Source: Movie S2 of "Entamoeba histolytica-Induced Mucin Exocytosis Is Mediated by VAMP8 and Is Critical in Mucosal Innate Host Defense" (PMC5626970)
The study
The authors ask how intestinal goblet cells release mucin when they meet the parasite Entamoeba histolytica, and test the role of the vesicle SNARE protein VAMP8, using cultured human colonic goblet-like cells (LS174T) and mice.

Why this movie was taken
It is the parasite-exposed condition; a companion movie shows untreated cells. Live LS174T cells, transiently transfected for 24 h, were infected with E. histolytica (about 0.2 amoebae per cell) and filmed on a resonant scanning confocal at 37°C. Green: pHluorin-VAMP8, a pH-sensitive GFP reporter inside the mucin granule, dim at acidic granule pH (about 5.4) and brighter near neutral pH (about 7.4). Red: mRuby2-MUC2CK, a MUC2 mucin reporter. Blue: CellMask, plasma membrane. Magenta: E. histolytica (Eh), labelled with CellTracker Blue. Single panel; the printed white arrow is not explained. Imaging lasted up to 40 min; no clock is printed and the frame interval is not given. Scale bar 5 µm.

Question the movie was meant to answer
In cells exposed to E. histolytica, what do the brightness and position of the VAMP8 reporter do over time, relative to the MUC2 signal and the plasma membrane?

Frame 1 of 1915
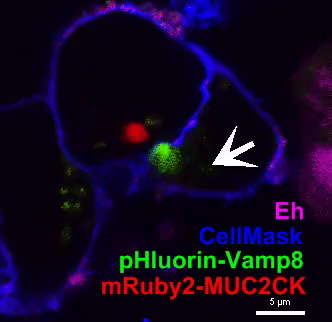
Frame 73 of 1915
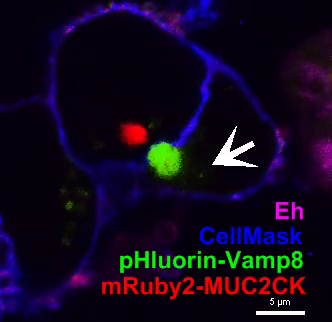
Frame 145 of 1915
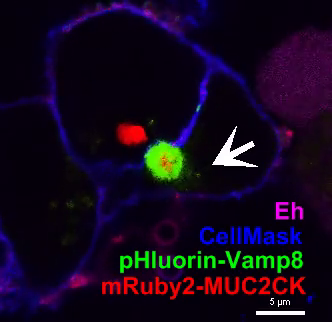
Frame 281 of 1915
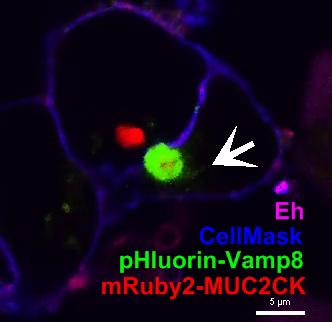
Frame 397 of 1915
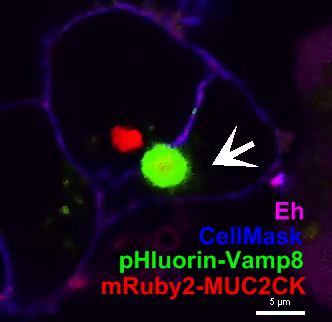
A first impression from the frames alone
Disc-to-ring expansion of the VAMP8 compartment: real swelling or a section through a large sphere?. Seen: the body changes from a grainy disc to a wide ring with a MUC2-filled centre. At the same time the MUC2 store widens, the rounded cell's far edge moves outward by roughly 2 µm or more, and hazy CellMask beside the compartment at the start resolves into clear junction lines. These last two changes are separate indicators of focus or cell shape that the notes did not use. Inference: hazy membrane sharpening into lines suggests an obliquely cut membrane giving way to a cross-section, which supports focal drift. Yet the rounded cell's edge keeps creeping outward after frame 1101, when the compartment has stopped widening, so the two need not follow one cause. If part of the growth is real, the compartment gained several times its membrane area.

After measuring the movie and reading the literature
Part of a mucin compartment's growth is refocusing
In one amoeba-exposed gut cell a bright mucin compartment seems to grow from a disc to a wide ring; the first of its two fast jumps coincides with a change of the whole picture, as when the focus shifts, but the second is local and may be real growth or the body moving up or down in the cell.

First, what went against a simple answer: one focal drift does not explain the whole movie, and without z-stacks axial movement can only be inferred. This is one compartment in one cell; the one other movie (untreated) has no such body.

Seen. The VAMP8 body goes from a 2.8 µm disc to a 7.3 µm ring holding MUC2, in two fast steps (frames 1-130, 361-505) around a flat plateau, then a slow rise. Its slice-integrated green signal makes the same two steps and then stops rising.

Step one looks like refocusing. I compared 50 patches away from the compartment with their own change during the plateau: 41 of 50 changed more. A magenta vesicle about 8 µm away, without VAMP8, opens from a filled spot to a ring over frames 1-121 and then holds, as the compartment does. The hazy CellMask patch is most rearranged near frame 65. The threefold gain in green during this step therefore cannot safely be read as de-acidification (inference).

Step two does not. Only 16 and 19 of 50 patches changed more than in the plateau, about chance (17), and the vesicle ring kept its size and brightness until about frame 457. The change is confined to the compartment, the adjacent MUC2 store, which steps at the same frame 381, and parts of the nearby junction. It may be real enlargement, or the body moving or tilting axially inside the cell. Shape favours an off-centre cut: a shell cut at its middle would look hollow at 1.5-2 µm radius, yet the body stays filled to about 2.7 µm, as a cap of a 3.6 µm shell does. A packed granule cluster would also look filled. I cannot separate these; I give each about 40%.

Other evidence against my reading: two spheres with one drift fit poorly, a red-filled dip at frames 109-330 is not sphere-like, thin-shell drift does not beat swelling on integrated signal, and late patch counts are unreliable because a quiet window also gave 35 of 50.

The rounded-cell cue needs correction: to frame 769 its edge moves mainly because the group slides left by about 0.9 µm; later widening is about 1.4 µm, cause untested.

The source paper already reports the enlargement and reads it as compound exocytosis; no size plot or focus control was found. What remains new is only that, in this example, one of two fast steps coincides with a whole-field change. A several-fold membrane gain is not supported; even if step two is all real growth, it is about 1.8-fold in area.

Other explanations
(a) One focal drift through fixed bodies throughout: about 20-25%; supported by disc-to-ring shape and step one, opposed by 16-19 of 50 tiles in step two. (b) Real swelling throughout, a hollow shell cut at its middle: 5%; it should have been hollow much earlier (centre/edge misfit rms 0.51 against 0.14-0.31 for drift) and does not explain why 41 of 50 other tiles change in step one. (c) Fusion of a packed granule cluster (authors' compound exocytosis): fits a filled disc becoming a ring and the local step two; cannot explain step one's field change; about 40% for step two. (d) De-acidification only, with threshold bloom: steepest-gradient radius also grows 1.33 to 3.57 µm, so brightness alone fails. (e) Sideways field shift: real, about 0.9 µm to frame 769, too small and not a zoom. (f) Real whole-cell deformation instead of focus in step one: would also change many tiles; cannot be separated without z data, but the far vesicle makes it less likely.

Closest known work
PMC5626970 (source, opened): the same enlargement, read as compound exocytosis; nearest known. What is left as new is only the split of this one example into a whole-field step and a local step. PMC5722646 (authors' commentary, opened in full): no imaging of enlargement. PMC6754373 (opened by keyword): smaller mucin granules in Vamp8-/- mice by EM, possible granule-granule fusion; static. PMC12866826 (opened in part): compound exocytosis by secretion and EM; no live enlarging compartment in the part read. PMC4830554 (opened by keyword): same cells and MUC2 reporter with PMA; no such compartment in passages returned. PMC5943362 (abstract only): keeping focus in time-lapse is a general problem.

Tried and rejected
My first conclusion, focus drift as main cause throughout (65-70%), was lowered after the tile test failed for step two. Two fixed spheres, one drift: poor fit. Cell-A edge motion against body growth: r=0.11, p=0.27. Left walls, top and lower strip do not correlate with body growth (-0.02, -0.06, -0.25); only vertex (0.40, p=0.03) and A/B junction (0.41, p=0.015) do. Haze-area fraction: not monotonic. Fig. 1D matched to scanned fixed ROIs: correlation to 0.99 but fold changes far above 4, not evidence. Slice integral: weakened by clipping and bleaching; not decisive. Late tile counts: baseline high (35 of 50 in a quiet window), not decisive.

